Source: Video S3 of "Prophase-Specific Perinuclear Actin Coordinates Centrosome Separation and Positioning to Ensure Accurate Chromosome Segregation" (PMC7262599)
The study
The authors use human U2OS cells carrying an analog-sensitive Cdk1 (cdk1as). The ATP analog 1NM-PP1 blocks Cdk1 and arrests these cells in late G2, before nuclear envelope breakdown, with the two centrosomes already separated. They ask which forces set centrosome position at this stage. The kinesin Eg5 is the motor that pushes centrosomes apart.

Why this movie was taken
It tests what happens when Eg5 is blocked after separation. Two representative cells, one per panel, both with the same treatment: 16 h in 2 µM 1NM-PP1 (the figure legend gives 20 h, 1 µM), then 5 µM of the Eg5 inhibitor STLC added before imaging, with 1NM-PP1 kept in. White/grey is GFP-alpha-tubulin, which labels microtubules; centrosomes are the microtubule organizing centers. The centrosome marker RFP-PACT is not shown. Methods describe maximum projections of z-stacks, normally every 5 min; the interval here is not stated. Clock in h:min, 00:00 to 02:40. Scale bar 10 µm.

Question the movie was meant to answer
Does the position of the two separated centrosomes change once Eg5 is inhibited, and if so how?

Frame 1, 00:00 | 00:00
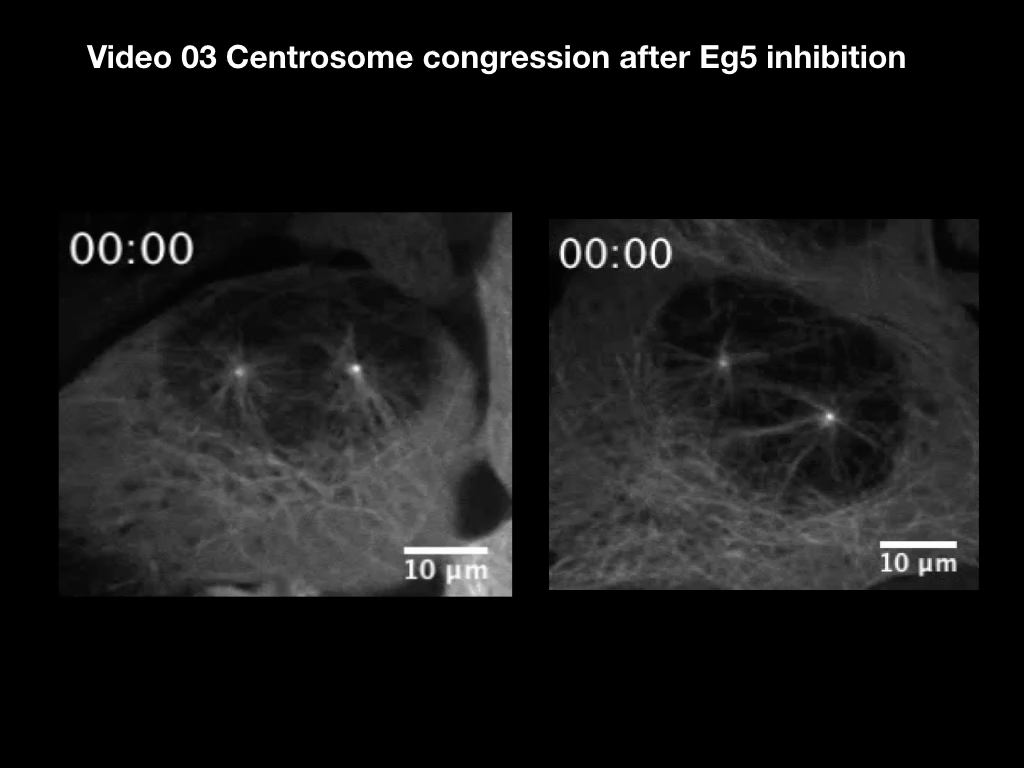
These are two human cells held at the G2/M border: Cdk1 is blocked, so they have prepared two centrosomes but cannot break down the nuclear envelope. Each centrosome nucleates and anchors microtubules, giving a bright GFP-tubulin focus with a radiating aster. Both asters overlap the nucleus in this projection, which cannot show whether they lie above or below it; in these flat cells the authors find centrosomes mostly beneath the nuclear disc. The nucleus excludes tubulin and appears as a dark oval, as expected if the envelope is intact. In other work, dynein recruited to nuclear pores in G2 helps tether centrosomes to the nucleus [PMC2850381]. Eg5, a four-headed kinesin, crosslinks antiparallel microtubules from the two asters and slides them apart.

The centrosomes start well separated, about 14 µm apart in one cell and 15.5 µm in the other, measured in projection. In the second cell, long curved microtubule bundles from one centrosome reach toward the other's territory, where antiparallel overlaps could form, though single overlaps are not resolved. Around the nucleus, the cytoplasm keeps a dense interphase-like network.

STLC is already present, so this is the start of the response rather than an untreated baseline. If separation is passively stable, the asters should stay put; if Eg5 continually balances an inward force, from motors such as dynein or a kinesin-14 or from the cytoskeleton, they should approach each other.

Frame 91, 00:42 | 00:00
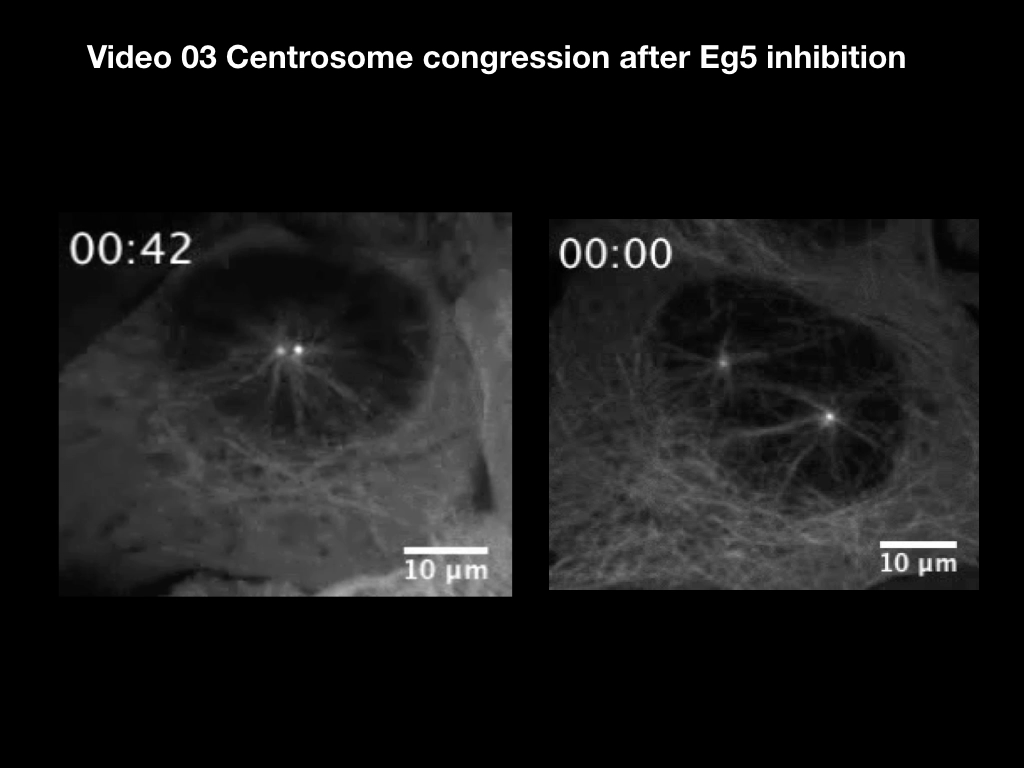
With Eg5 blocked, the first cell cannot keep its centrosomes apart: they close from about 14 to 2 µm in 42 min. Spacing holds or widens slightly until 00:06, then falls at about 0.5 µm/min to under 5 µm by 00:28, before slowing as the pair gets close. Both centrosomes move inward over the nucleus, so this is not one drifting toward a fixed partner.

This argues against passively stable separation and fits an inward force normally opposed by Eg5. Both asters survive and the nucleus still excludes tubulin, so neither microtubule loss nor envelope breakdown explains the approach. The rate is far below typical dynein stepping speeds, so drag, nuclear tethering or microtubule turnover probably limits it. The movie does not identify the force: minus-end-directed motors or the actin cytoskeleton could supply it.

The centrosomes remain two resolved foci, their microtubules now forming nearly one radial array. The second cell's clock is still at 00:00, so it gives no evidence yet.

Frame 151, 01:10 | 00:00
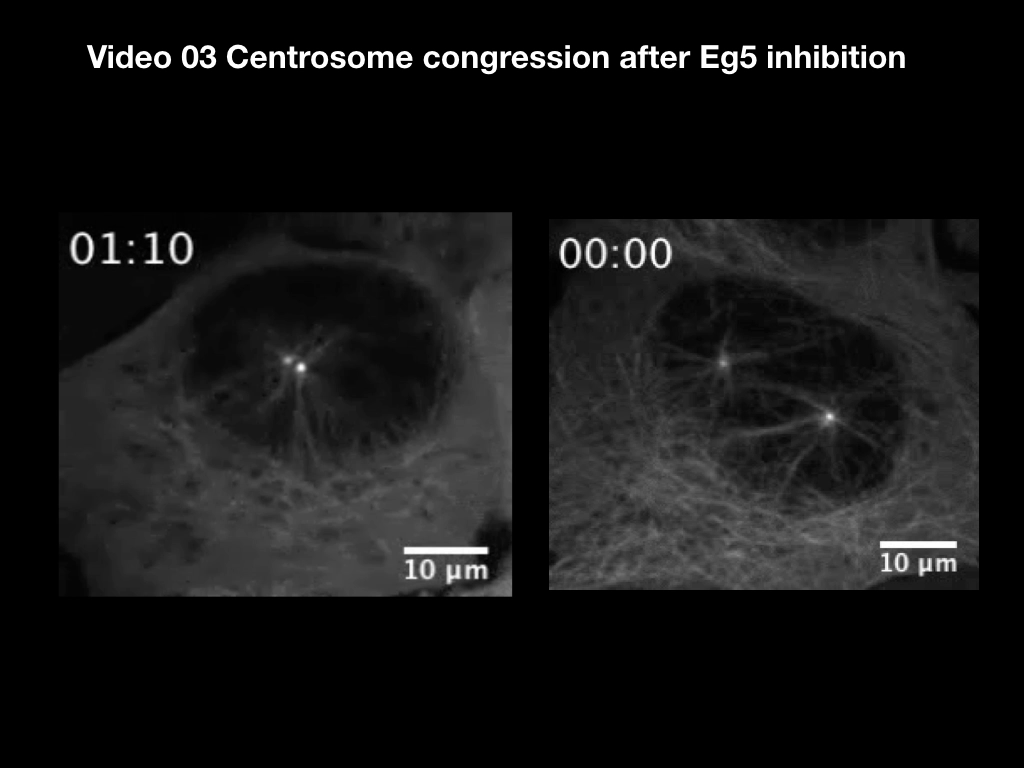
The first cell has reached a collapsed state and stays there: with Eg5 still inhibited, its centrosomes remain a close pair, about 2 µm apart, for another 28 min. Spacing varies between roughly 1.8 and 3 µm; the widest value, at 01:00, is reversed by 01:04, so nothing visibly restores separation. In other work, raised levels of Kif15 can take over Eg5's role in spindle assembly [PMC5405935], but Kif15 acts mainly in mitosis and no such rescue appears in this G2 cell.

The centrosomes do not fuse into one focus. Probably the surrounding pericentriolar material sets a minimum distance, or the inward pull fades once the asters share a centre and few antiparallel overlaps remain. The movie cannot separate these possibilities. The pair's axis tilts by more than 30° by 00:54, swings back by 01:00 and tilts again by 01:06, so the collapsed pair is already loosely coupled and free to turn.

Microtubules still radiate across the tubulin-excluding nucleus, consistent with continued G2 arrest. Fewer rays stand out at 01:10, but bleaching or focus could cause this. The second cell is still at 00:00.

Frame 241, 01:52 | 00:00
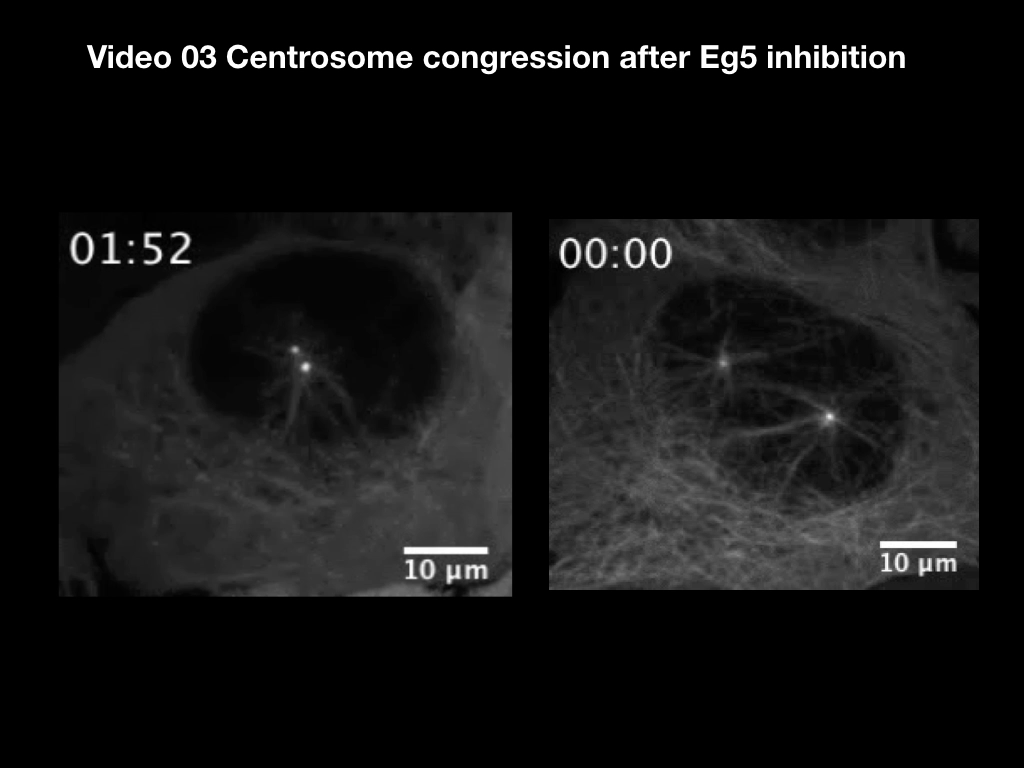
With Eg5 still inhibited, the first cell's centrosomes remain a close pair and make only short-lived excursions over these 42 minutes. Spacing widens from about 1.8 to 3.3 µm by 01:24, drops to 1.9 µm within two minutes, widens again to nearly 3 µm at 01:30 and 01:38, and is about 2.4 µm at 01:52. The pair therefore fluctuates around a short distance, far below the original 14 µm, as if residual outward pushes are small and soon countered.

The axis between the centrosomes swings back and forth by tens of degrees. Changing pulls from turning-over microtubules, or a flexible linker, could explain this; the movie does not say which.

Distinct rays are visible again at 01:16 and 01:52, so the sparse aster at 01:10 was not progressive microtubule loss. Many run toward the nuclear edge facing the broader cytoplasm, yet the pair stays near the middle of the tubulin-excluding nucleus, consistent with continued G2 arrest. The second cell's clock has not started.

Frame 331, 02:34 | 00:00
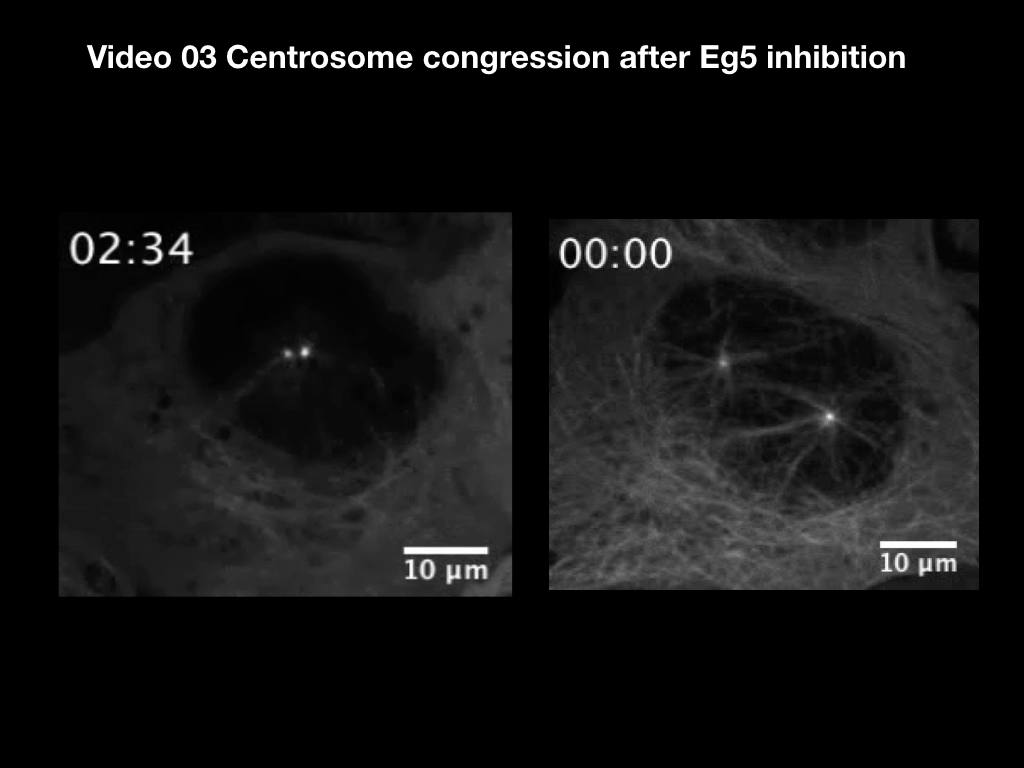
With Eg5 still inhibited, the first cell's collapsed centrosomes separate more than once but cannot hold the gap. The pair tightens to about 1.6 µm at 01:58, widens to about 4.7 µm by 02:18, its largest spacing since the collapse, and closes to about 2.5 µm by 02:22. It opens again to nearly 4 µm at 02:30, then returns to about 2 µm by 02:34. An inward force therefore probably still acts at short range, since each opening is undone within minutes. The outward excursions could come from residual pushing by microtubules or other motors, or from unequal pulls on the two asters; projection may hide some of the distance.

The pair's axis turns by roughly 60° between 01:58 and 02:12. It then stays near that direction while the spacing changes, apart from a swing of about 25° at 02:30, so rotation and separation are at least partly independent.

Fewer rays stand out from the pair, leaving by 02:34 mainly a long curved bundle toward the nuclear edge. GFP-tubulin signal in the cytoplasm has fallen to about half its starting level, so bleaching probably contributes alongside any real remodelling. The nucleus still excludes tubulin, consistent with continued G2 arrest. The second cell remains at 00:00.

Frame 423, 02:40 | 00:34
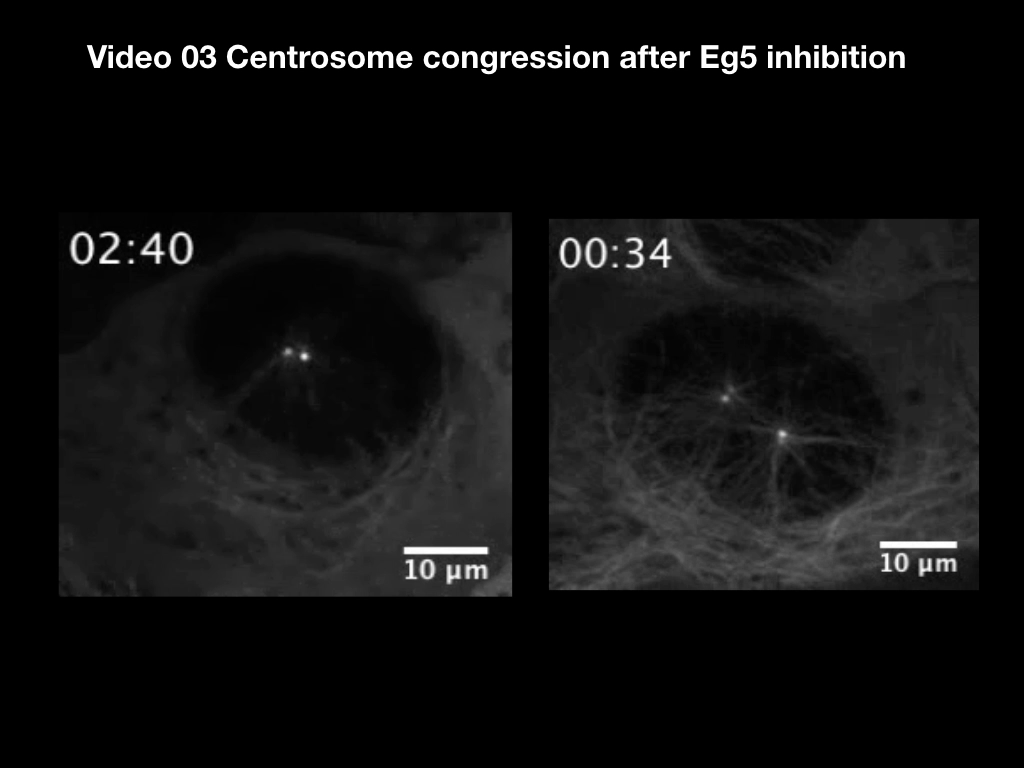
The second cell, now running, also loses centrosome separation with Eg5 blocked, so the collapse is not peculiar to the first cell. Its centrosomes stay about 15.5 µm apart until 00:04 and close at roughly 0.3 µm/min to about 10 µm by 00:20. They then approach more slowly and unevenly, dipping to about 7 µm at 00:32 before springing back to nearly 9 µm at 00:34. Both move toward the middle of the nucleus, so the inward force or forces act on each.

This approach is slower than the first cell's and weakens while the pair is still far apart, so proximity alone cannot explain slowing here. Perhaps nuclear tethering, drag or pulls on outward-facing microtubules resist it; the rebound at 00:34 suggests that something can still move the centrosomes apart briefly without Eg5. Thick bundles keep changing: one runs out past the nuclear edge at 00:02–00:04, but has thinned to ordinary rays by 00:12. Active remodelling, with both asters intact, argues against microtubule loss as the cause. The nucleus still excludes tubulin, consistent with G2 arrest.

The first cell's recording ends at 02:40 with its pair still about 2 µm apart.

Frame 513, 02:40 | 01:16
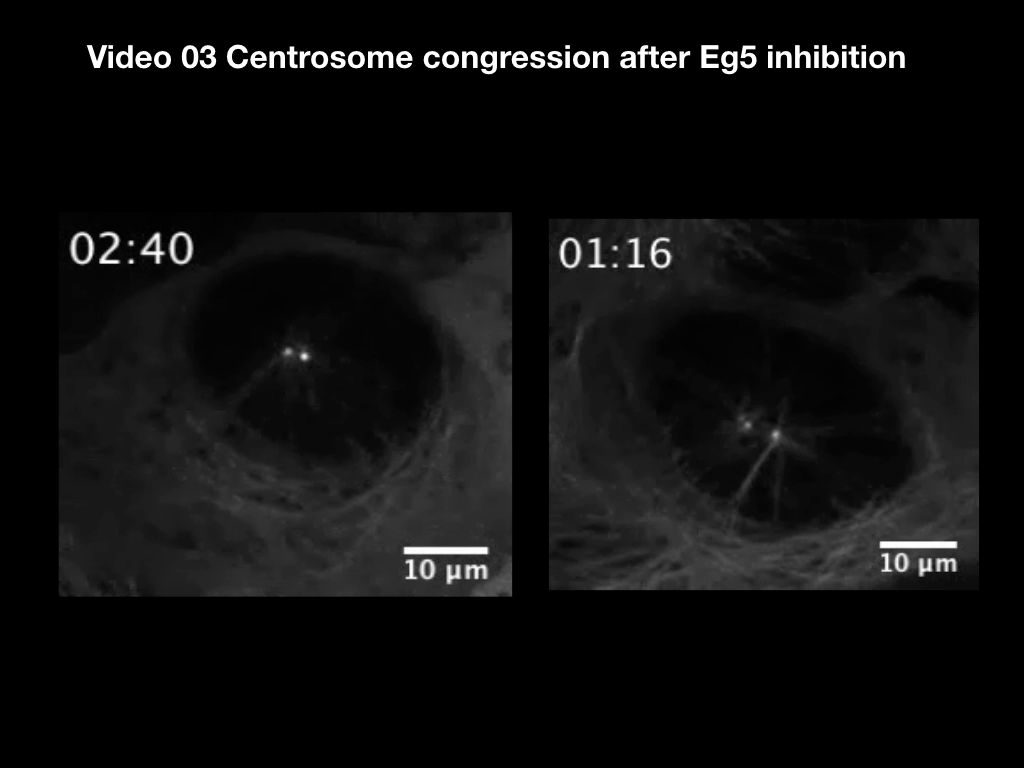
With Eg5 still blocked, the second cell's centrosomes come together in steps: the earlier slowdown was a pause, not a new stable spacing. They fluctuate between roughly 7.5 and 9 µm until 00:58, then close to under 5 µm by 01:06, at about 0.55 µm/min, similar to the first cell's approach. They slow again to reach about 3.5–4 µm at 01:16. An inward force probably persisted through the pause, held off by tethers or opposing pulls until these gave way.

Both centrosomes move inward during the rapid step, but the nucleus also shifts, so each one's share is uncertain. A thick microtubule bundle joins one centrosome to the nuclear edge from about 00:50. It is still there as the rapid step begins, fades by 01:08, and a similar bundle forms by 01:14. Fast closure therefore starts with the bundle in place, which weakens the idea that it anchored the centrosome; it could instead pull or push. Microtubules seem to link the centrosomes at 00:48 without prompt closure, so visible contact alone does not set the timing. The nucleus still excludes tubulin, consistent with G2 arrest.

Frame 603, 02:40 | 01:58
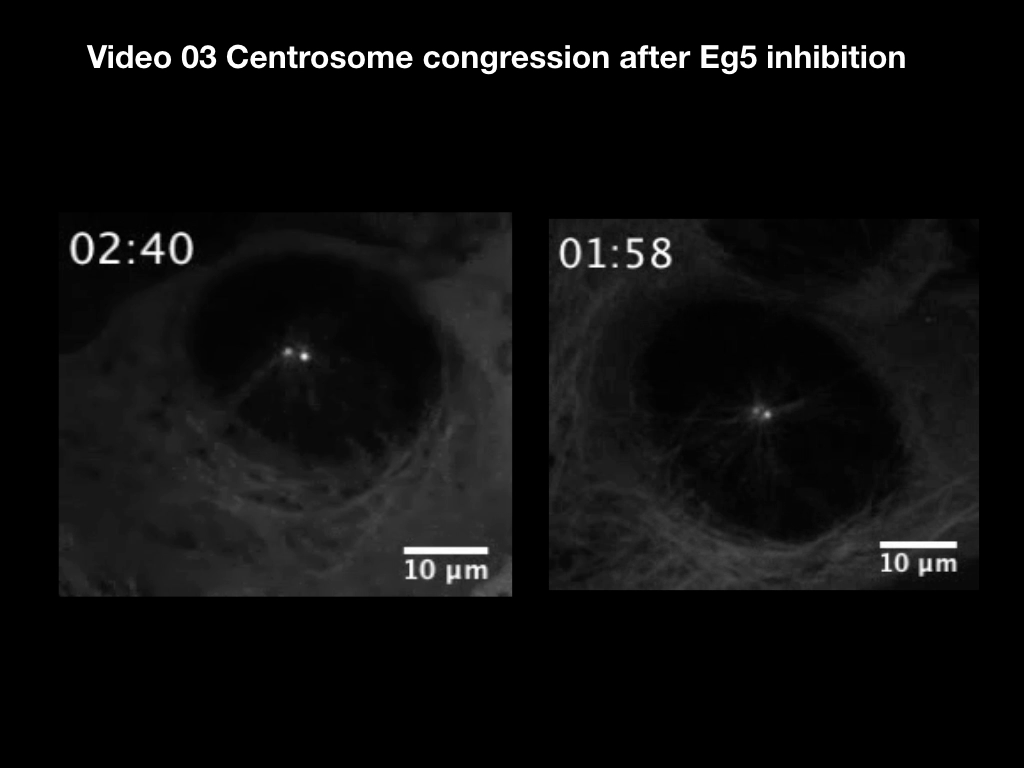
With Eg5 still blocked, the second cell completes its collapse. The centrosomes close from about 4 µm to 1.4 µm by 01:24, roughly 0.3 µm/min, both moving inward. They then stay near 1.3–1.7 µm through 01:58, so both cells reach a close pair: the first in about 42 min, the second in about 84. Keeping separated centrosomes apart thus appears to need continued Eg5 activity in both cells, though no untreated cell is shown.

The re-formed bundle to the nuclear edge is still present at 01:24, then thins by 01:30. The pair closes the last gap with it in place, so again it does not act as a firm anchor.

By 01:36 the two asters form nearly one radial array. Fewer rays stand out by 01:58, perhaps from remodelling, bleaching or focus. This pair's spacing varies much less than the first cell's, suggesting more balanced forces or tighter coupling, but its axis still swings by 20–30°, so it is not rigid. The two foci remain distinct and the nucleus still excludes tubulin, consistent with G2 arrest.

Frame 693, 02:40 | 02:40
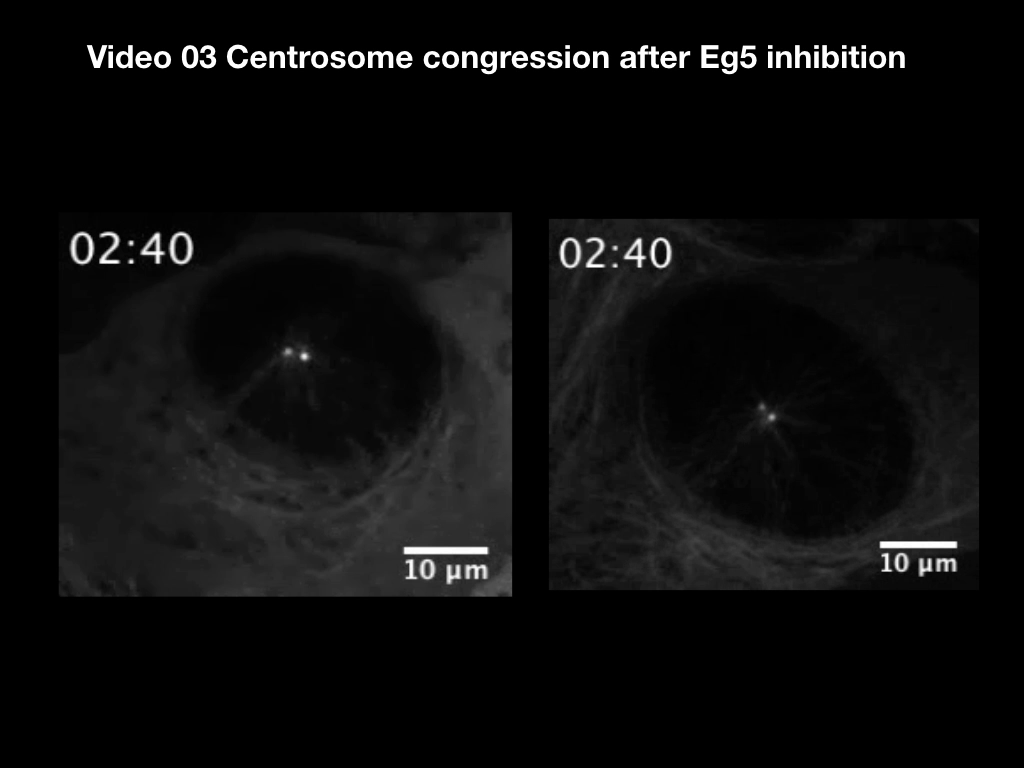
With Eg5 still inhibited, the second cell's centrosomes stay collapsed for the last 42 minutes, about 1.3–2 µm apart against 15.5 µm at the start. The gap widens slightly by 02:20, narrows by 02:26 and reaches about 1.8 µm at 02:40, changes near the measurement limit, so neither cell shows lasting re-separation.

The pair's axis swings by roughly 30° and partly back, so this pair too is only loosely held in orientation, though still steadier than the first cell's. The pair stays near the middle of the nucleus, probably because microtubule forces around the shared aster roughly balance.

The aster keeps remodelling: a bundle reaches the nuclear edge at 02:04, spreads into finer rays, and a similar one appears at 02:32. The sparse rays at 01:58 were therefore not progressive microtubule loss. Tubulin remains excluded from the nucleus, consistent with G2 arrest.

Both cells thus suggest that separated centrosomes need continuing Eg5 activity against an inward force, whose source this movie, without an untreated control, cannot identify.

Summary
In these G2-arrested cells, two centrosomes lie against the nucleus, each organizing a microtubule aster. Their separation appears to be an active balance, with Eg5 pushing outward against an inward force. With Eg5 blocked, both cells lose that separation.

The first cell's centrosomes hold about 14–15 µm until 00:06, fall below 5 µm by 00:28 and reach 2 µm by 00:42. They stay a close pair until 02:40, with repeated brief widenings, the largest to about 4.7 µm at 02:18 and nearly 4 µm at 02:30, each undone within minutes.

The second cell's centrosomes start about 15.5 µm apart, reach 10 µm by 00:20, and fluctuate between about 7 and 9 µm until 00:58. They then close to under 5 µm by 01:06, about 3.5–4 µm at 01:16 and 1.4 µm at 01:24, and end at about 1.8 µm.

Both partners move inward, and the asters merge into nearly one radial array. Microtubules persist and the nucleus excludes tubulin throughout, so neither microtubule loss nor mitotic entry explains the collapse.

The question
Yes: after Eg5 inhibition, the separated centrosomes move together along the nucleus and remain a close pair. The movie answers this clearly for both cells. In the first, compare 00:00 with 00:42, 01:10 and 02:34; in the second, 00:00 with 00:58, 01:24 and 02:40.

It answers only partly whether Eg5 loss is the cause. This movie has no cell without STLC, no pre-drug baseline and no washout, and only two chosen cells are shown. Companion movies support the reading: in the same arrest, asters separate after STLC is washed out, and another STLC-treated cell also brings its centrosomes together near the nuclear centre. The distances are projected and so are minimum values. The movie shows that an inward force probably exists, but not whether dynein, another kinesin or actin supplies it. The authors report that disturbing actin, or microtubules with nocodazole, blocks the approach, which this movie does not test.

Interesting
1. The second cell's centrosomes approach in steps, with a pause while still far apart; the first cell's approach is more continuous. Tethers to the nucleus may hold and then release. The thick bundle to the nuclear edge is an unlikely tether, because rapid closure begins while it is still in place. Confidence: high for the pause, low for the cause. Test: track many cells in 3D, correcting for nuclear motion, with nuclear dynein recruitment reduced.

2. Collapsed centrosomes stay distinct. Their axis swings in both cells, and in the first the gap repeatedly reopens and recloses. Pericentriolar material may set a minimum distance, with residual forces moving the pair. Confidence: high that they stay distinct and that the first cell's gap fluctuates, low for mechanism. Test: fast 3D imaging with a centrosome marker, after Kif15 inhibition or linker depletion.

3. Both pairs settle near the middle of the projected nucleus. Balanced microtubule forces could centre the merged aster, or the meeting point may simply lie midway between the starting positions. Confidence: moderate for position, low for centring. Test: cut microtubules on one side by laser and look for displacement and recentring.

